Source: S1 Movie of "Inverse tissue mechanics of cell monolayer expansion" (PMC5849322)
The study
The authors grow a one-cell-thick sheet of MDCK (strain II) dog kidney epithelial cells from a dense drop on a soft, collagen-coated polyacrylamide gel. They record cell motion and the forces cells exert on the gel together, and use both to estimate the sheet's mechanical properties with a computer model.

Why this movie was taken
It is a representative example of the image analysis that supplies the model's data. Left: phase contrast image of the cells; white arrows are the tissue velocity field, obtained by optical flow between successive images. Right: same field, red fluorescent beads (0.5 µm) embedded in the gel; white arrows are traction force, calculated from bead displacement relative to the cell-free gel imaged after trypsin. Imaging began 48 h after seeding; one frame per 5 min, clock 0 to 355 min. Scale bar 100 µm. No arrow length scale is given. The caption names no drug treatment, so this is presumably the untreated condition.

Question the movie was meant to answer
How are tissue velocity and traction force distributed across the sheet, and how does each change over time?

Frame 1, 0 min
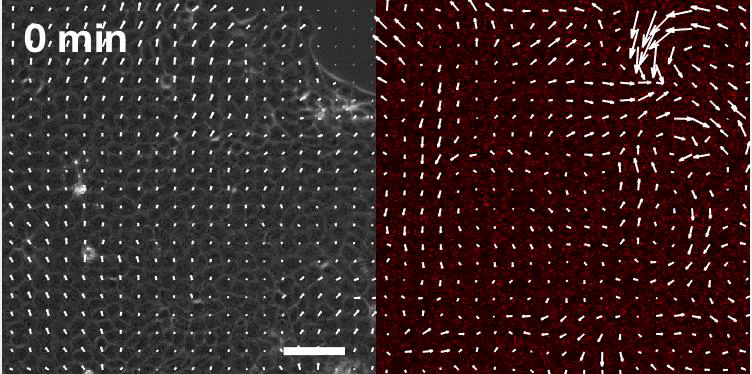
An MDCK sheet is a mechanically coupled tissue: cadherin junctions join neighbouring cells, actomyosin contracts inside them, and integrin adhesions transmit that force to the collagen-coated gel. A crawling cell pulls the gel backward to move forward, while junctions let cells pull on one another, so local traction and local motion need not match. Tracking both together will show where the sheet drives its own spreading and where cells are carried or pushed by neighbours.

At the start, the sheet is confluent, with closely packed cells and one cell-free area bounded by a smooth, concave margin. Motion is already collective: neighbouring velocity arrows are nearly parallel across many cell diameters, mostly running toward the free space or roughly alongside it, and turning gradually elsewhere in the sheet. Traction is far more uneven. The largest forces cluster beside the margin, many pointing into the sheet, as expected if edge cells pull the gel inward while advancing; a few strong arrows start over cell-free gel, where no cell is seen to pull, so not all of the cluster can be read as edge-cell force. Deep in the sheet, tractions are mostly smaller and vary in direction although cells there still move, which hints that forces through junctions help carry them. A few phase-bright bodies are probably rounded, dividing or dying cells. One frame cannot yet show whether the margin advances.

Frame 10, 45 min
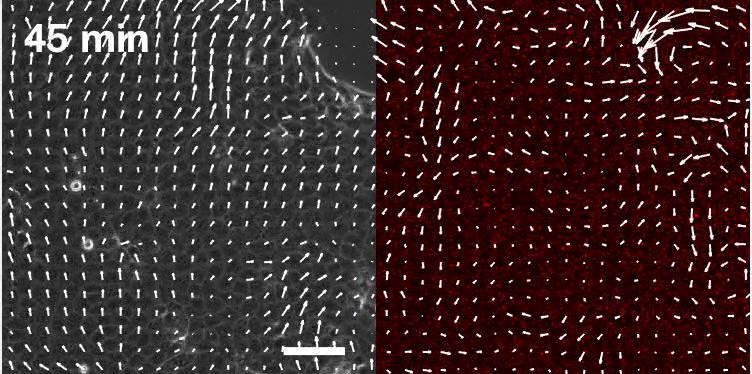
The sheet keeps flowing as a collective at a nearly steady pace, without yet visibly closing the free space. Velocity arrows almost double by 10 min, but the cells do not: they already travel at about 12 µm/h over the first 10–15 min and at about 10 µm/h by 30–45 min. The first increase therefore comes from how the flow is computed at the start, not from cells accelerating. A coherent fast stream does strengthen slightly deeper in the tissue, behind the edge cells. The margin stays almost in place, so many cells are probably moving past the opening rather than into it.

Traction is also largely steady: its map keeps its pattern, while the cluster of large forces beside the margin narrows and weakens a little. Long-lived adhesions could hold this pattern while junctions carry cells along.

Two phase-bright bodies become smoother and rounder without visibly dividing, and drift slightly with the flow; they are possibly dying cells.

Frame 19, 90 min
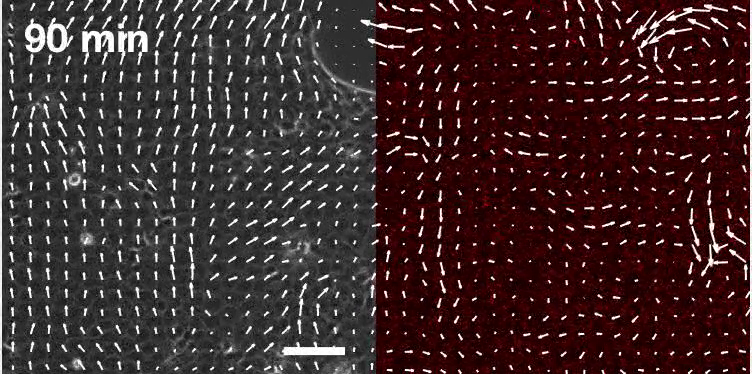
The whole sheet begins to speed up, from about 11 to 14 µm/h on average, and deep in the tissue a stream converges on a site where a cell may be leaving the layer. Cells at that site were slow and gain speed as they turn from running toward the free space to running into it; just beyond, cells barely move, so tissue is probably compressed there. A phase-bright, irregular cell appears at the site by 60 min, has streaks radiating from it at 70–80 min, and is still bright at 90 min. This is probably an extrusion, with neighbours stretched around it, although division or overlapping protrusions could look similar. In other epithelia, crowding can trigger extrusion (PMC12571905).

Several cells away, tractions strengthen and converge on a focus, suggesting local contraction where tissue speed is low. Elsewhere, a long file of tractions opposes the motion, as expected for crawling cells, while below the margin they strengthen roughly along the motion, suggesting cells dragged by neighbours.

The margin smooths into an arc but advances little; tension from an unlabelled actin cable is possible.

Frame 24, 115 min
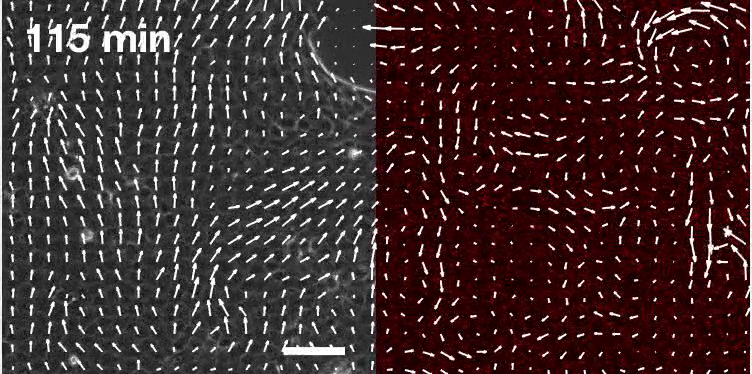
The sheet keeps accelerating, to about 17 µm/h on average, and draws slower cells into its collective flow rather than piling more of them up at the interior site. The phase-bright cell there stays bright to about 105 min and then dims, while the stream lengthens and runs past it into tissue that was nearly still. Completed extrusion may have relieved local crowding, but the cell's fate is unclear.

Across the sheet, a sluggish patch also speeds up and aligns with its neighbours, consistent with pull through junctions. The flow there tilts toward another irregular phase-bright site, beyond which motion slows. Round bodies nearby drift less than about one cell diameter.

Tractions beneath the margin weaken, while a sideways-pointing group strengthens deeper inside where cells move toward the margin's side; simple crawling or drag does not explain that angle. The files opposing motion and the large forces near the margin persist, and the margin barely advances.

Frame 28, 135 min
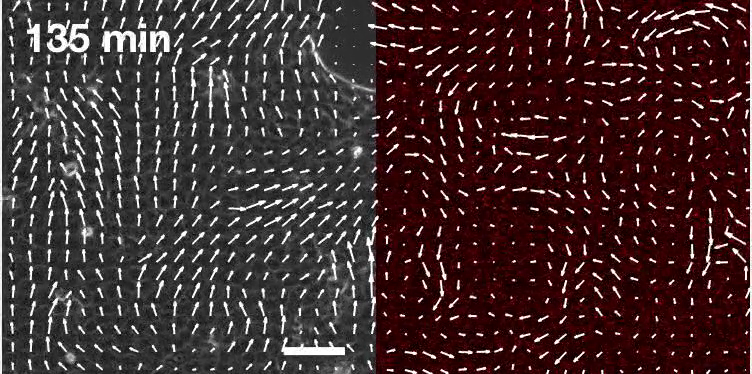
The sheet's flow is reorganising around a few interior sites, some of which probably mark cells leaving the layer. The second site from my last note now draws its neighbours more strongly: the files beside it tilt further toward it, and another phase-bright patch appears next to it by about 130 min. Nearer the free space, a new bright patch emerges around 125 min. Velocities lengthen toward it, then turn toward the opening beyond it. Extrusion or contraction could pull neighbours inward, or converging flow could crowd cells and come first; the order here does not decide. Bright texture moving can also bias optical flow locally.

Behind the interior stream, more cells turn to follow its direction, so collective alignment spreads rearward. Tractions strengthen there, some opposing motion and others crossing it, consistent with active crawling mixed with forces passed through junctions.

The large tractions around the margin weaken after 120 min, as does the strong file below it. The margin barely moves, so this relaxation does not come with visible closure.

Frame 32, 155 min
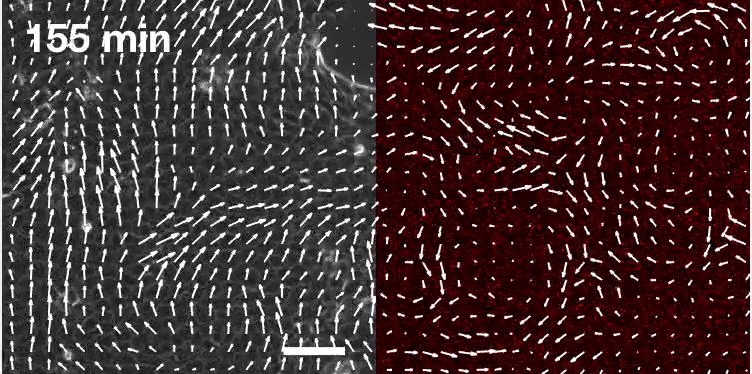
The sheet, still accelerating to about 21 µm/h on average, is splitting into two streams that diverge, so tissue at their junction is probably being stretched while cells further along are squeezed together. One stream straightens and speeds up past the round bodies to about 30 µm/h; beside it, cells turn more sharply sideways, roughly alongside the free space, and a slow zone persists between that stream and the free space. The two streams draw apart at close to 30 µm/h while lying only about 90 µm apart sideways, a fast strain for a packed layer.

At the second phase-bright site, the files tilted toward it straighten and shorten while cells on its opposite side speed up and lean inward. That favours converging flow over the steady local pull suggested earlier. The patch nearer the opening dims and its neighbours slow, so its effect was also transient. A small bright body appears deeper in by 145 min, possibly a division or extrusion.

Tractions in the straightened stream rotate until two groups oppose each other, consistent with local contraction. Those below the margin weaken further, and the margin's flank advances about 6 µm, roughly a third of a cell.

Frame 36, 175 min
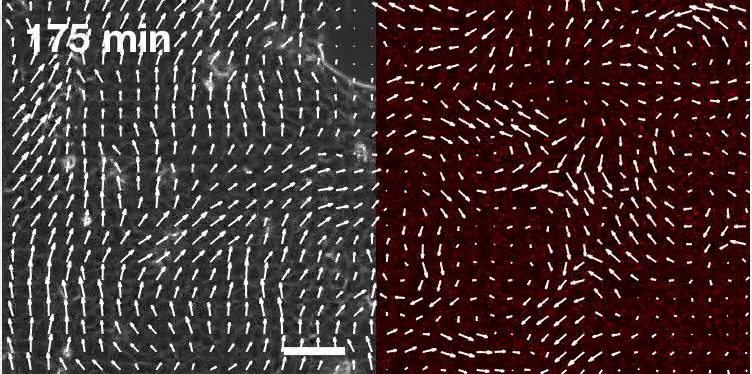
The two diverging streams are losing speed and their directions are drawing closer, so stretch at their junction is probably easing: their sideways separation falls from nearly 30 to about 20 µm/h. Cells in the straightened stream slow steadily, and the sideways stream shortens, although a slow zone remains beside it. Two phase-bright patches sharpen within the slowing tissue, one from faint texture already there, the other from about 165 min. Crowding, division or extrusion could explain them, but none is resolved.

This slowing is local. Averaged over the sheet, motion is at its fastest yet, about 22 µm/h or twice the early speed, because other cells speed up: those on the far side of the second bright site run faster toward it, still favouring convergence, and a fast patch forms behind the sideways stream.

Traction does not fall with speed in the slowing streams. The opposing groups persist and one file lengthens, while a second opposing pair strengthens beneath the sideways stream, partly across its motion. This is consistent with local contraction, with the cells straining against the gel rather than travelling. A strong cluster deeper beneath the margin's side weakens, and the margin's flank advances about 5 µm.

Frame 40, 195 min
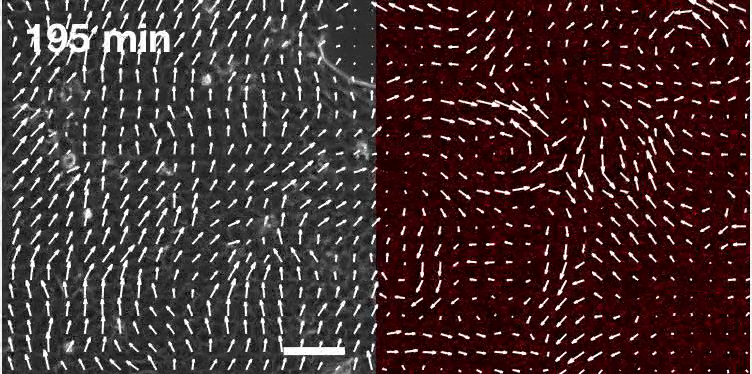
The two streams are merging into one diagonal flow, so the stretch between them keeps easing. The straightened stream tilts toward the sideways one, which slows and turns toward the opening, and by 195 min nearly parallel motion has replaced much of the divergence. Junctional coupling could spread this alignment, though a shared directional cue is possible.

Flow now converges around a phase-bright patch deeper in the sheet that sharpens by about 190 min: cells behind it move quickly, while those beside it slow and lean inward. Crowding, extrusion or division could explain this. At the second bright site, inflow from the far side slows and bright texture spreads, consistent with crowding. Nearer the opening, an irregular bright cell becomes a compact body, possibly dying or rounding for division.

Beneath the former sideways stream, one side of the opposing tractions gives way to a file directed against motion, as expected for active crawling. The other opposing group persists as a curved file and strengthens, so local contraction probably continues there. Mean traction across the sheet is now at its highest so far, about a third above its early level, just after speed has begun to ease. The margin advances only about 3 µm.

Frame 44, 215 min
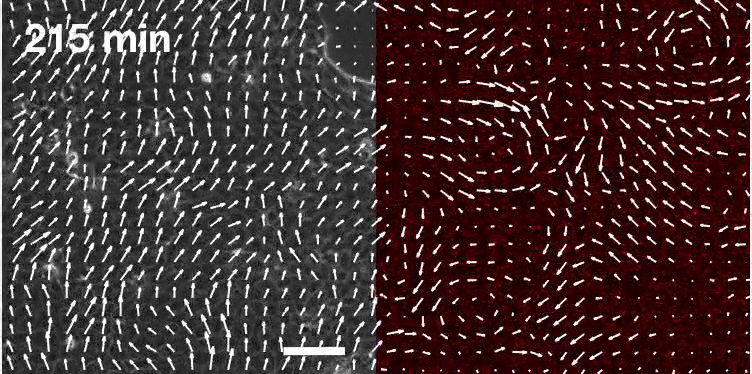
The sheet stays collectively mobile and mostly well aligned, but a new bend starts inside it. A band in the middle tilts sideways and lengthens by 210–215 min, meeting cells that lean the opposite way, so tissue is probably being compressed where they meet. The deeper phase-bright patch fades by about 205 min, yet neighbours still converge near it, so this inflow does not depend on a visible bright cell. Behind it, part of the fast stream slows while an adjacent group speeds up.

Traction is redistributed. The curved file keeps a strong upper row while its remaining arms shorten a little, and the file opposing motion rotates partly across it, so the interior contraction changes shape more than it relaxes. Beneath the margin, one row strengthens along the free edge while a deeper row pulls toward it at an angle, consistent with new local contraction. Nearby cells speed up diagonally, and the margin's flank creeps forward about 5 µm.

Two bright bodies change shape: one gains a bright tail, the other becomes less compact. Neither visibly divides or leaves the sheet.

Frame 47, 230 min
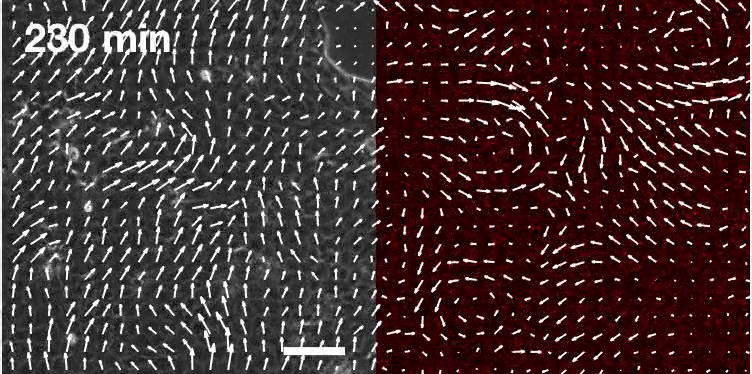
The sheet is building a curved stream: cells in its middle travel diagonally sideways, then swing round and partly back. The sideways band lengthens at each step, reaching about 30 µm/h, and recruits cells behind it by 225–230 min, while those ahead lean inward more strongly. Tissue is thus being squeezed between the incoming and turning flows. The meeting zone nearer the sheet's far side also persists, as cells opposite the band keep leaning toward it in a longer file. Such turning is probably helped by junctional coupling.

The fastest cells do not sit on the largest tractions. Beneath them the gel forces are modest and point partly along the motion, while the curved file beside them holds its strength, which favours cells being carried by neighbours over strong local crawling. Elsewhere, a row of tractions strengthens in slower tissue, and the row below the margin lengthens further as the margin creeps forward only about 2 µm.

Near the stream's rear, bright texture sharpens into a thin V, possibly a stretched cell border or debris. The round bodies nearby hardly move and do not visibly divide.

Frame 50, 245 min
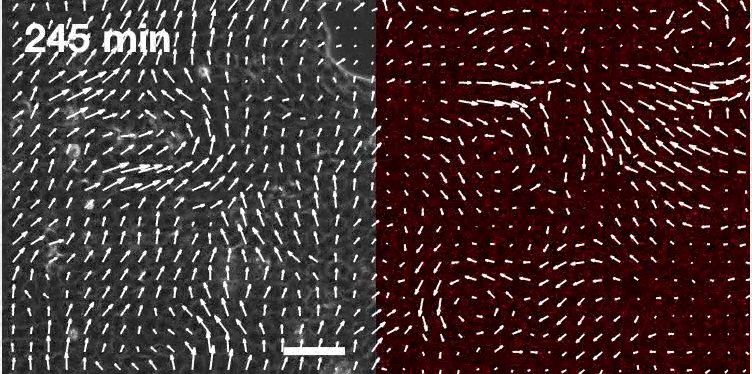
The curved stream is tightening into a partial swirl, with tissue probably squeezed inside its bend. The sideways band lengthens and flattens further, while cells at the turn swing more firmly back and a second fast group builds on the other flank. Both flanks meet in a slower pocket, where bright texture becomes streaked and branched, consistent with crowding or overlapping protrusions. The thin V behind the stream breaks up, so a lasting stretched border is less likely.

The pocket's edge is also where tractions from two sides increasingly meet: one row straightens and lengthens partly along the motion, and another group points back against it. Local contraction could therefore be helping draw cells in, whereas traction stays modest beneath the fastest band and the lower curved file mostly disperses. A second opposing pair strengthens below the margin, which creeps forward by only 2–3 µm.

Farther back, the smaller sideways band shrinks as cells opposite it lean in faster. A faint, curved bright outline appears behind them from 240 min, possibly a cell border or fold.

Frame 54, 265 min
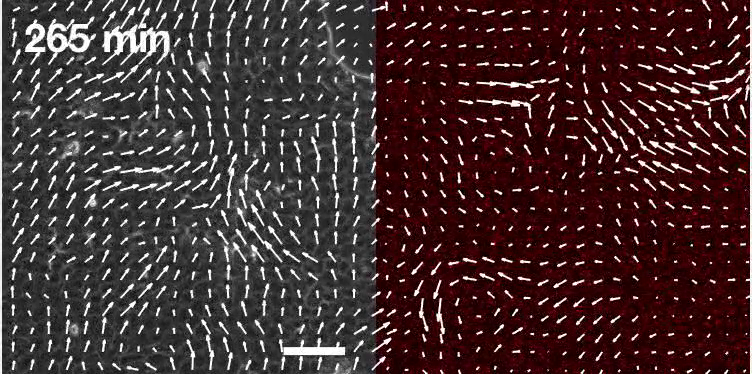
The partial swirl is loosening, and the sheet's fast motion shifts toward the outer flank of the bend. The sideways band and the band across the pocket both shorten, and fewer cells at the turn swing back. Meanwhile, cells opposite the sideways band lean in faster, a file nearer the margin speeds up, and a new diagonal stream builds behind the band. Where that stream runs up behind the band, cells slow and faint bright texture appears from about 255 min, so tissue is probably being compressed there. The branched texture in the pocket dims, suggesting its crowding was partly transient.

Traction strengthens below the margin, where two opposing groups converge more tightly on slow tissue between faster files. This suggests that local contraction there is resisted by the gel rather than producing much travel. Farther back, a pair of tractions lengthens in slow tissue, while a neighbouring file runs partly across the new stream, so simple crawling does not explain it.

The margin keeps creeping into the free space, by 3–4 µm here, even as these forces build behind it. The curved outline fades, arguing against a lasting fold.

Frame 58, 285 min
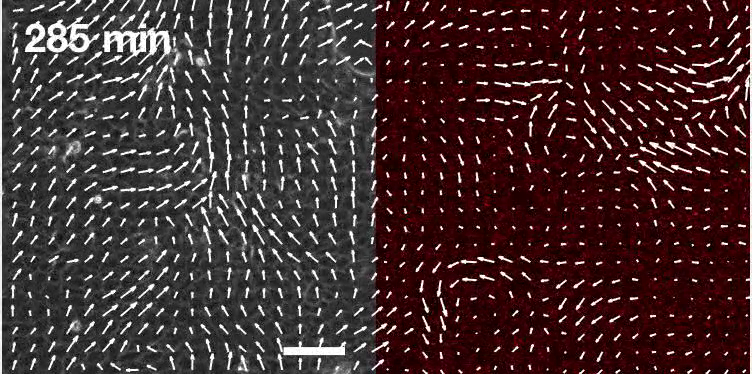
The partial swirl is resolving into a shared outlet: cells from both flanks now merge into one stream running alongside the opening. The sideways band shortens and its leading cells swing round sooner, while the cells opposite keep leaning in; where they meet, a column of parallel velocities lengthens from 275 min. Incoming tissue is thus probably being redirected rather than only squeezed. Behind the band, slow cells pick up speed toward this column and the bright texture dims, suggesting the compression there was transient.

Convergence also shifts farther along, where more cells turn toward a new bright patch that emerges beside a round body at 280–285 min. Crowding, division or extrusion remain possible.

Traction does not strengthen with the column, consistent with cells being carried through their junctions. The strong row in the neighbouring tissue weakens, and the opposing groups below the margin shorten and narrow, suggesting contraction there is partly relaxing. The margin moves on by 3–4 µm, and its bright rim starts to fade at the corner between flank and lower arc, where cell texture appears; cells may be spreading or protruding into the free space there. Velocity arrows now cover some gel that is still free of cells, so they do not mark the margin.

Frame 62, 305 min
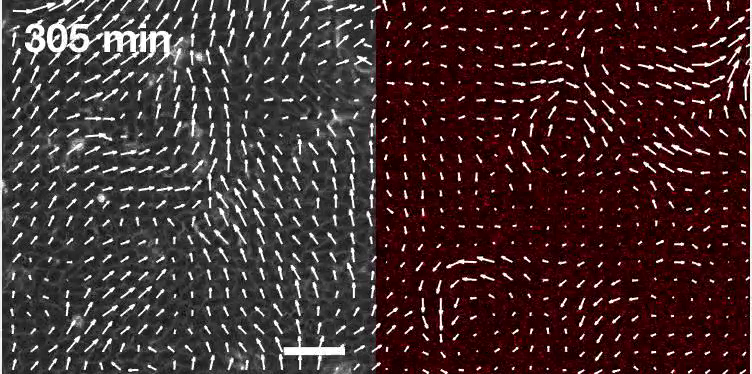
The merged outlet stream persists, but its two sources are separating from each other, and a slow pocket opens beside the sideways band. Cells there lose speed by about 295 min, and streaked bright texture appears by 300–305 min, consistent with crowding or stretched borders. On the opposite flank, cells next to the band speed up to about 34 µm/h without changing their lean, a file behind them lengthens, and those farther out turn only slightly toward the opening, so sideways squeezing probably continues. Convergence on the recent bright patch softens. A small bright body appears beside it by 300 min; its fate is unclear.

Below the margin, the opposing tractions shorten further and a gap widens between them, extending the relaxation of that contraction. It is mostly a real loss rather than a transfer: a curved group deeper in also weakens slightly, the lower curved file persists, and only the forces beside the free edge stay strong. Those now point largely toward the free space, not inward as expected for edge cells crawling forward, so pull from neighbours or tension along the edge is possible.

The margin advances faster, by 5–8 µm in 20 min, and the rim at its corner is lost as cells fill it. Near the opening, a bright patch sharpens into an irregular shape.

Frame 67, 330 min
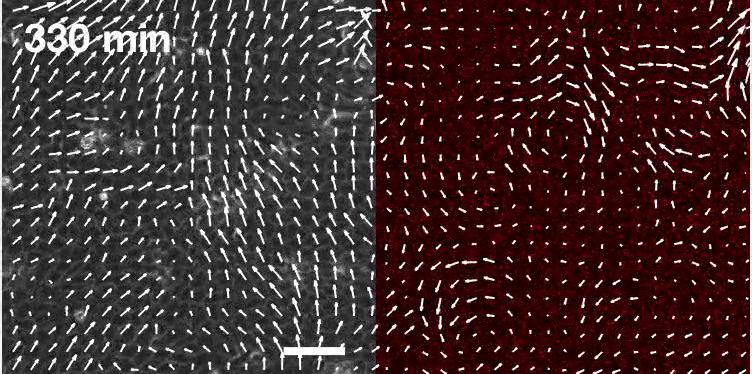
The merged outlet stream is losing drive while slow tissue persists behind it. The sideways band gradually shortens and turns, and cells beyond the pocket mostly head toward the outlet. Within the slow tissue, the phase-bright body that now looks ring-like is one of the round bodies present since the start. Having stayed bright for over five hours without dividing, it is more likely a dying cell or remnant than a mitotic one. A second patch sharpens beside it; rounding, extrusion or overlap could explain this, but none is resolved.

On the opposite flank, cells deep in the sheet speed up a little and lean further inward, while those nearest the band hold or lose their lean. Bright texture sharpens where this flow meets the band, consistent with crowding. Bracket-like bright borders persist in the slowing column, and their cause is unclear.

Below the margin, one opposing traction group shortens and rotates, while the other stays strong and steepens. The deeper curved group weakens further. Strong forces remain beside the free edge.

The margin now moves clearly: its flank and lower arc each advance about 10 µm in 25 min, and edge cells travel at about 20 µm/h. Closure speeds up although the sheet as a whole is slowing.

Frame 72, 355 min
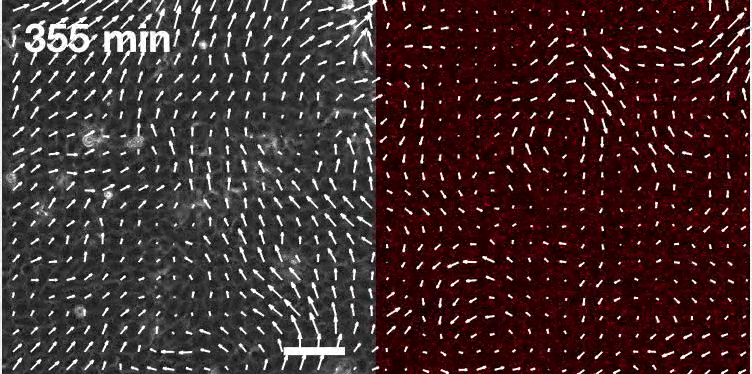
The sheet is losing both speed and traction overall: mean speed falls from about 18 to 15 µm/h and mean traction by roughly a tenth. The sideways band keeps shortening, and the outlet column narrows and weakens. On the opposite flank, cells deeper in tilt further inward, while those nearer the band slow from about 30 to under 20 µm/h and turn upright or away, leaving a slow pocket between diverging paths. Tissue there is probably being stretched, and the bracket-like borders fade.

The long-lived round body persists as a coiled outline in slow tissue, and the patch beside it becomes compact by 350 min. Neither visibly divides or leaves; extrusion or overlap remains possible.

The lower curved file loses much of its strength, as do the row beside the margin's flank and one opposing group below the margin. This suggests fading local contraction. The other group persists, and edge cells keep moving at about 20 µm/h, so the margin still advances and only a narrow wedge of its free space is left in view. Full closure is not shown.

Over six hours, sheet-wide speed and traction rose and fell together, yet from place to place they were unrelated and traction pointed along motion as often as against it, supporting force transmission through junctions alongside local crawling.

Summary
MDCK cells pull on the gel through integrin adhesions and on one another through cadherin junctions, so neighbours can carry a cell beyond where it crawls. At 0 min, the sheet moves in parallel files, mostly toward or alongside the free space, with its largest tractions by the margin. Matched to the displacement of the cells themselves, the arrows give a mean speed near 11 µm/h for the first hour; the jump in arrow length by 10 min is an artefact of the first frames. Speed then doubles to about 22 µm/h by 165 min and falls to about 15 µm/h by 355 min. Streams diverge (about 155 min), merge (195 min), form a partial swirl (230–250 min) and resolve into one outlet (285 min), while the prevailing direction persists.

The margin is nearly still until about 120 min. Its flank then advances at about 14 µm/h and its lower arc at about 9 µm/h, and both speed up to about 26 µm/h after 300 min. In all, they move roughly 70 and 50 µm, leaving a narrow wedge of free space in view; full closure is unproven. Many phase-bright patches come and go, but two round bodies persist for all six hours without dividing, so they are probably dead cells or remnants. No division or extrusion is resolved.

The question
Velocity has a shared direction across the whole field, on which streams strengthen, turn and merge (135, 215, 265 min). Traction has no shared direction: it is strongest by the margin at 0 min, weaker there by 135 min, then concentrated at interior and submarginal sites (215, 265 min), with several fading by 355 min. Local departures from the mean flow are no broader than traction patches; both fade over about 70 µm, a few cells. Traction maps are the longer-lived, still half similar after 90 min, when the local flow pattern is mostly gone.

Over time, speed and traction rise and fall together: mean traction gains about a third and peaks near 195 min, about half an hour after speed. From place to place they are unrelated, and traction points along motion as often as against it. This supports force transmission through junctions but does not measure it. Without a traction scale, replicates or a stress map, force magnitudes and material properties remain unknown.

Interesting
1. Opposing tractions converge beneath the margin from about 215 min, are strongest at 265–275 min and then relax. They could mark a multicellular contractile pulse. I am confident of the pattern, moderately of contraction. Imaging a myosin reporter with traction, then inhibiting myosin locally, would test this.

2. The margin advances fastest after 300 min, when the sheet is slowing, tractions by its original position are long gone and those beside the edge point largely toward the free space. Other epithelia close gaps by crawling and by a contracting actomyosin cable (PMC4510701); flow from behind could add to either. I am sure of the advance and unsure of its cause. Imaging actin, cutting the margin by laser and blocking protrusion by Rac inhibition would help separate these.

3. Transient phase-bright cells appear at several slow or converging sites, including about 60–105 min. Crowding might trigger extrusion (known in other epithelia, PMC12571905), or extrusion might draw neighbours in. Confidence is low, because cell fate is unresolved and bright texture can bias optical flow. Nuclear and caspase reporters, with 3D imaging, would show fate and whether convergence comes first.

